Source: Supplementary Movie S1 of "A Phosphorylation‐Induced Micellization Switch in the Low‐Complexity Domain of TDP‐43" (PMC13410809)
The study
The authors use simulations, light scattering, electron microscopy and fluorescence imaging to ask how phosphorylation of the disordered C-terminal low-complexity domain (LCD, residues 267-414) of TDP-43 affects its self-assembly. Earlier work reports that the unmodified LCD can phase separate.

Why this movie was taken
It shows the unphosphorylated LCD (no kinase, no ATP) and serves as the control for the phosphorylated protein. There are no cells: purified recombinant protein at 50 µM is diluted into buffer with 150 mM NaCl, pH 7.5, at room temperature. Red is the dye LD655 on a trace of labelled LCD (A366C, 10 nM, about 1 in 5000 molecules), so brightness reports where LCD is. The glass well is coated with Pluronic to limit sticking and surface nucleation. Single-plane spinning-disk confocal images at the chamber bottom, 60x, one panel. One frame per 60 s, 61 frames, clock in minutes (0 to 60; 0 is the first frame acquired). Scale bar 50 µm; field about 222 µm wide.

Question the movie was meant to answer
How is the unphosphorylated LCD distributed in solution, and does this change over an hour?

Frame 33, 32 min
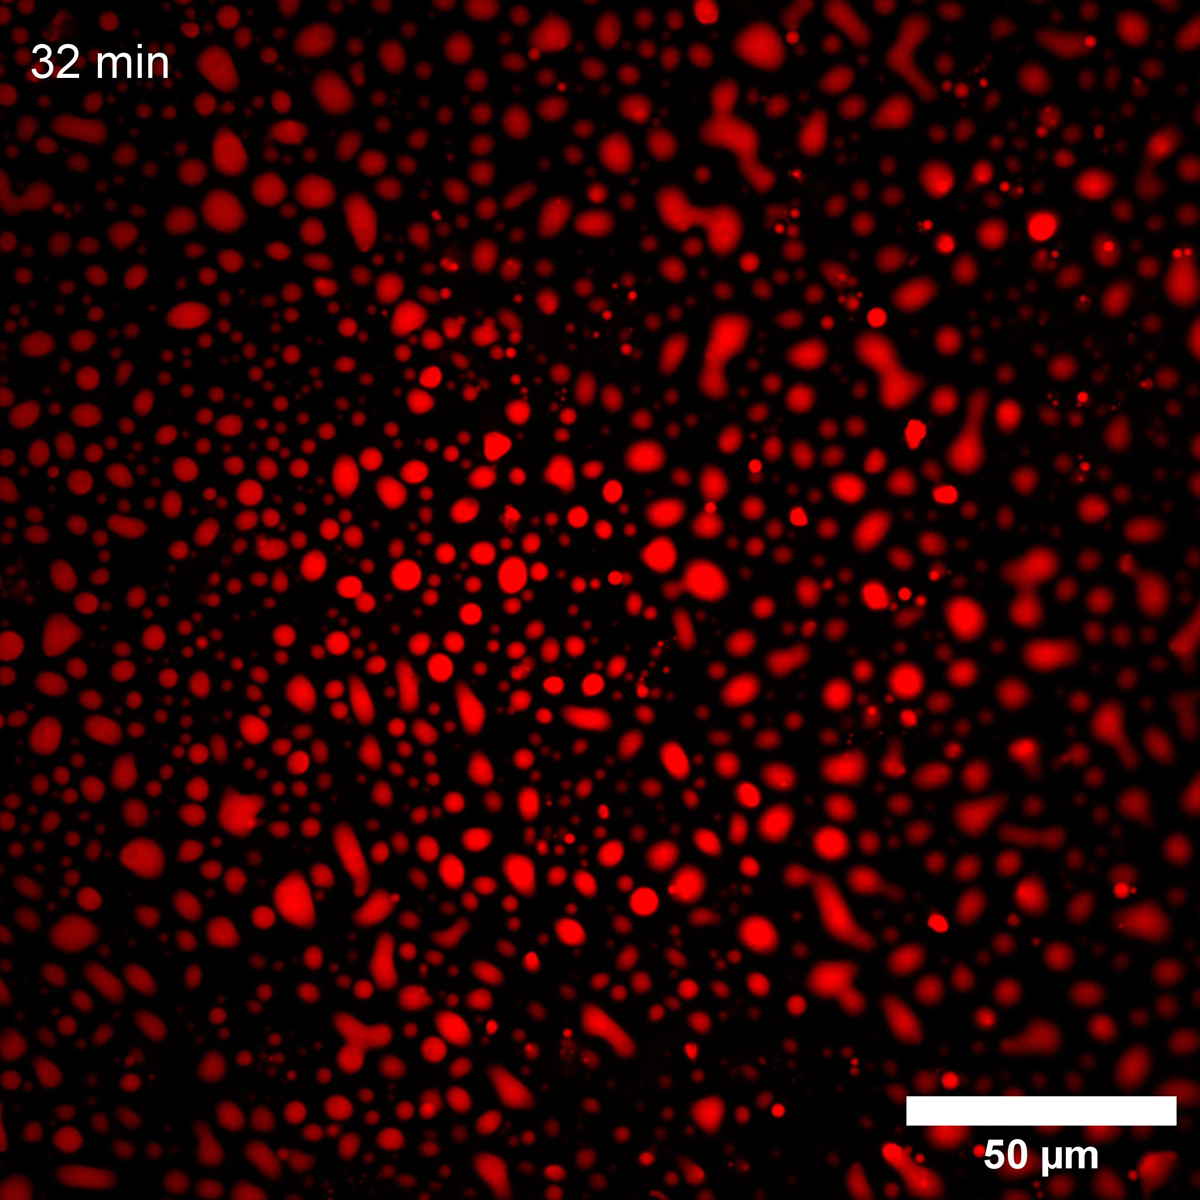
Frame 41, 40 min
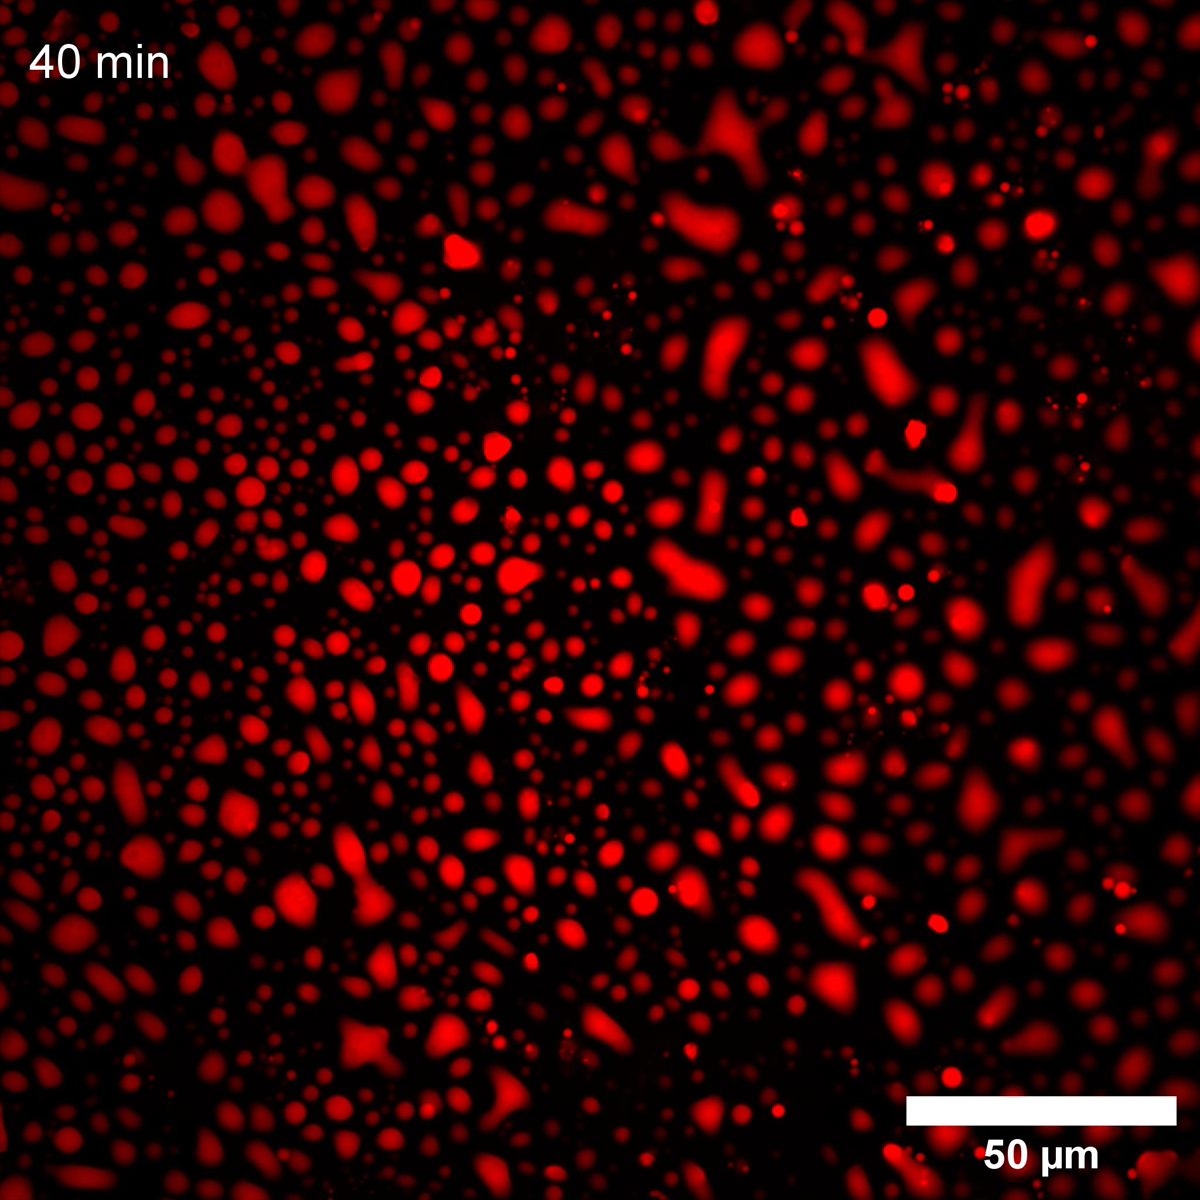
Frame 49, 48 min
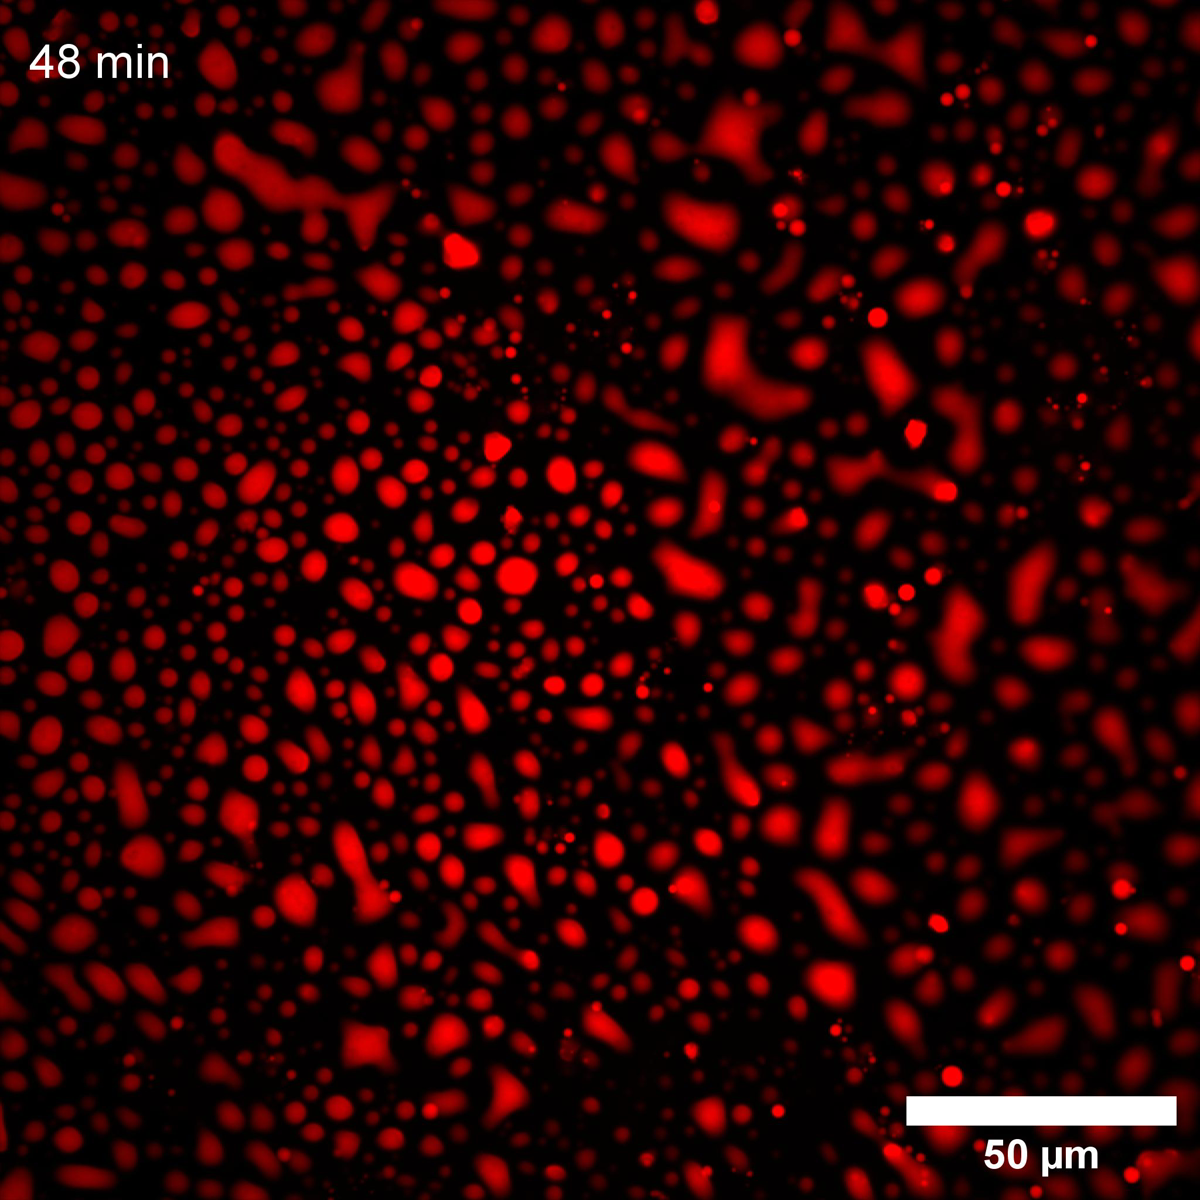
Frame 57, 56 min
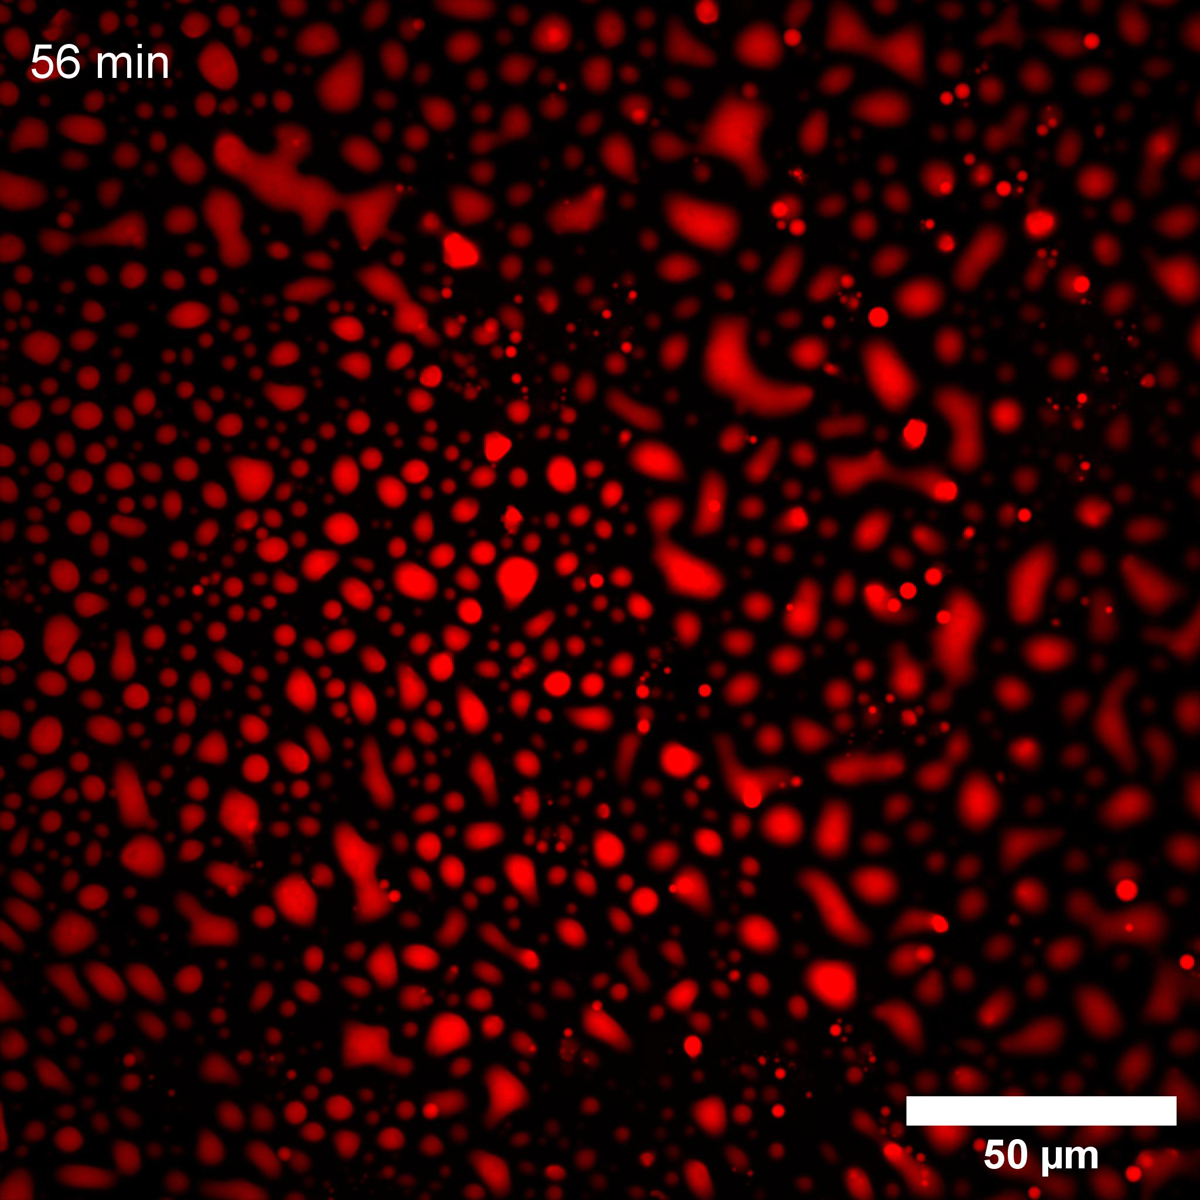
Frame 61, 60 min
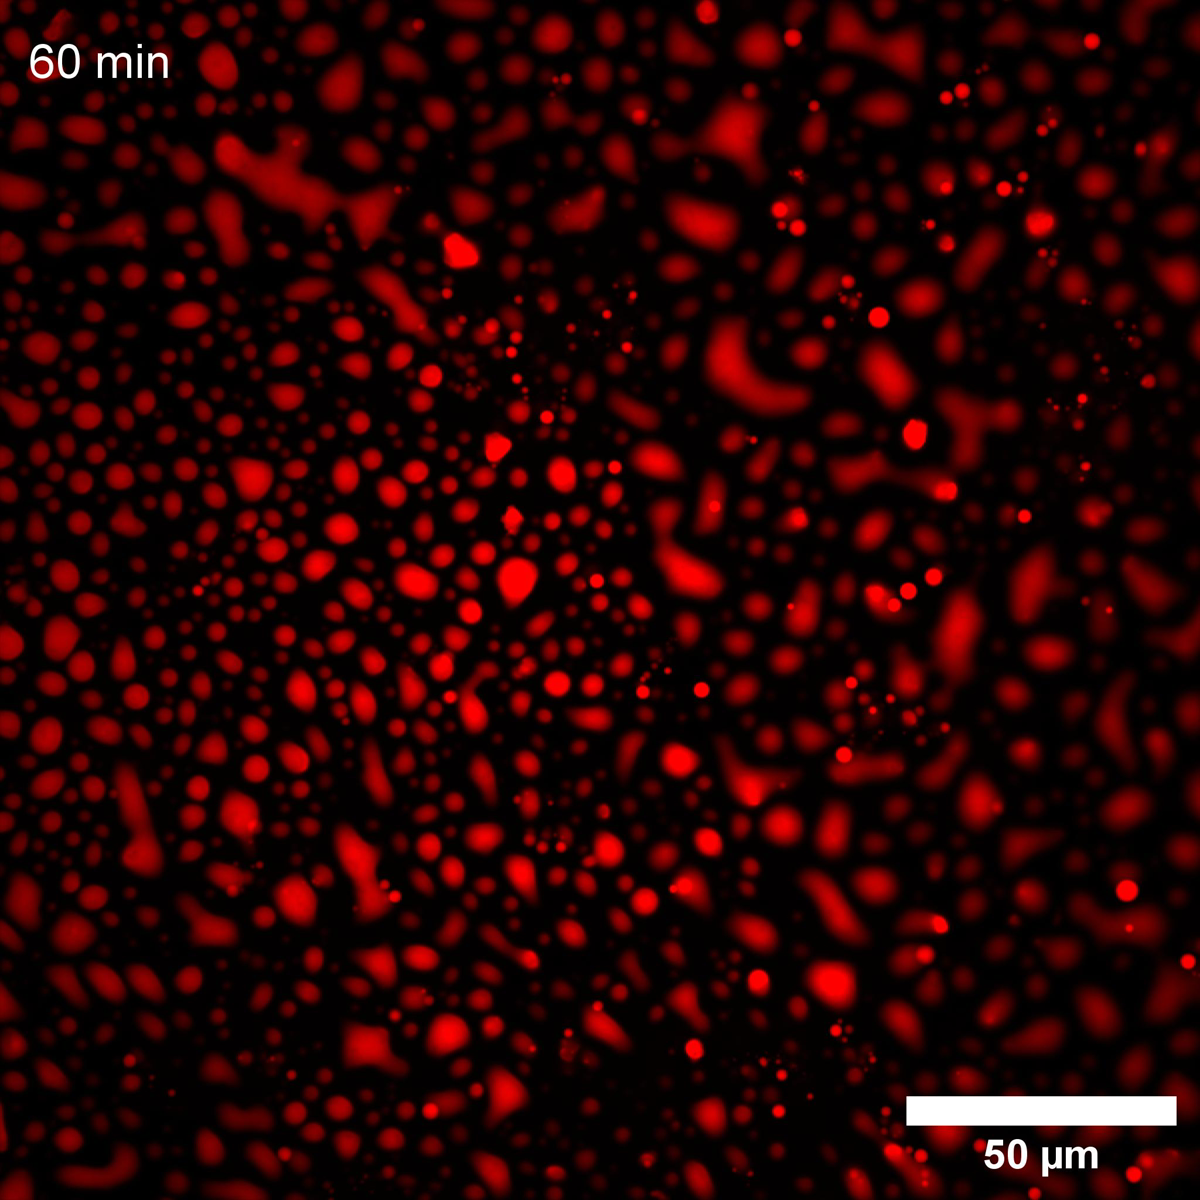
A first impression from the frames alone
A bright sphere sits on or in a dim condensate for about 28 minutes without being absorbed. From 32 min a compact bright spot overlaps an elongated spread body, and it is still distinct at 60 min in every sampled frame. Elsewhere, bright spheres fuse or vanish into larger bodies within a minute or so. Two drops of the same liquid in real contact should merge by surface tension. A long-lived inclusion therefore suggests a solidified particle, a drop of different composition, a drop resting on top with a trapped buffer film, or a sphere stuck to glass in a hole in the spread body. It qualifies the earlier view that bright spheres and dim bodies are simply one liquid at different stages of wetting. A single plane cannot tell inside from on top.

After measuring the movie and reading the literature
A protein droplet that would not merge
In a dish of TDP-43 droplets, one small bright ball landed between two spread-out droplets just before they joined and stayed visible on or in the joined droplet for at least 29 minutes, as did three other balls or spots on other droplets; one focal plane cannot tell whether they truly touch or why they did not merge.

TDP-43's disordered tail forms drops that sink to the chamber floor, spread and fuse. The first reader saw a bright ball survive on a dim spread body. That holds; its cause is untested. No z-stack, bleaching or second dye exists, so contact, stiffness and composition cannot be decided.

What is seen: the ball is absent at 30 min and appears at 31 min between two separate bodies. A minute later a bridge joins them at that spot. The ball, about 2.2 µm across, is fitted in 30 of 30 frames to 60 min with nearly constant radius. It is one object, and drift is negligible.

The lower body took up a different ball between 29 and 30 min, with a lasting rise in clipped signal. A second uptake at 44-45 min rests on shape alone.

It is not unique. Four long-lived spots overlapping dim bodies were confirmed by eye, including one that landed on a body at 35 min and stayed intact while that body spread. Among sharp tracks on the right, 132 of 203 last one or two frames and 40 last ten or more. That tally is not a rate of failed fusion: most long tracks lie in gaps or at edges, some are clumps or split tracks, and the detector missed the focal ball. Three spheres beside or partly over dim drops apparently merged after 11, 17 and 22 frames, though some may simply have been reached by growing neighbours.

Several results weaken the first reading. The ball's late motion, 0.24 px/min, matches 17 isolated spheres, 0.25, so immobility does not show that the host holds it; sticking to glass is as good a reason. The ball is clipped at 255, so its late brightening is only the host dimming. No film is visible. Irregular clumps in the field show that aggregates were present.

I favour, at about 40%, a droplet lodged against the body with a barrier delaying fusion, because the bridge formed at its landing site and other spheres apparently merged late. A sphere on glass or at another height is about 30%, a stiff particle about 25%.

Higher-salt movies saturate and give no clear repeat; the phosphorylated one has none. The source text describes only coalescence and did no image analysis; Fig. 3d could not be opened. The nearest paper opened simulates arrested fusion by maturation. What is left as new is four sites in one movie: a new case of a known kind, of modest interest.

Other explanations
1) Sphere stuck to glass or debris with the host flowing round it, or sphere and host at different heights without contact: about 30%, raised after a check. For: isolated and overlapping spheres are equally immobile; it landed in a gap on the glass; sharp spheres and soft bodies coexist in the same regions. Against: it crept about 8 px in the first 10 min (0.56 px/min), and (1108,609) landed on an existing body. 2) Stiff, gelled or pre-aggregated particle: about 25%. For: round outline unchanged for 29 min; irregular bright clumps are present in the same field, e.g. (912,442); protein diluted from guanidine with no spin described for imaging. Against: ThT growth in the paper takes about 60 h at 15 µM; it is round, unlike the clumps; no stiffness test. 3) Different composition: a few per cent, untestable because clipped. 4) Serial replacement, drift or frame artefact: under 3%, excluded by full-rate tracking.

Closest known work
Nearest opened: PMC8924231 (passages): simulated competition between maturation and coalescence giving arrested, aspherical condensates. Same: fusion fails when drops mature. Differs: simulation, and the product is a deformed drop, not a round sphere kept on a fluid body. PMC8109789 (passages): TDP-43 prion-like domain droplets with ThT-positive fibrils at the surface; a possible skin, no fusion test in the passages seen. PMC13140710 (passages): TDP-43 LCD droplets fuse and wet the coverslip; the ordinary background. Not opened, abstract openings only: PMC11788481 (arrested coalescence, simulation), PMC11288893 (FUS solid surface over days to months), PMC11053090 (condensate surface charge and stability against coalescence), PMC12918987 (arrested TDP-43 CTD clusters in yeast). Left as new: only the configuration, round bright spots persisting on spread bodies of TDP-43 LCD within an hour, 4 sites in one movie.

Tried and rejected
Serial arrivals: rejected by per-frame fit. Drift and duplicate frames: rejected. Brightness as composition: rejected, clipped. Dark moat at the focal sphere: not seen; a dark notch near (946,188) was not followed up. Sphere riding with the host: not supported, body midline above it stays at x 712-713 while the sphere reaches 714.5. Immobility as proof that the host holds it: rejected by isolated spheres. The 40 long tracks as 40 non-merging spheres: rejected. Objects at (915,432) and (945,490): do not match the description. A check gave no output. S2/S3 detector counts rejected as crowding. Long tracks at (1023,891), (1049,221), (989,1018) are bright parts of soft or clipped bodies.

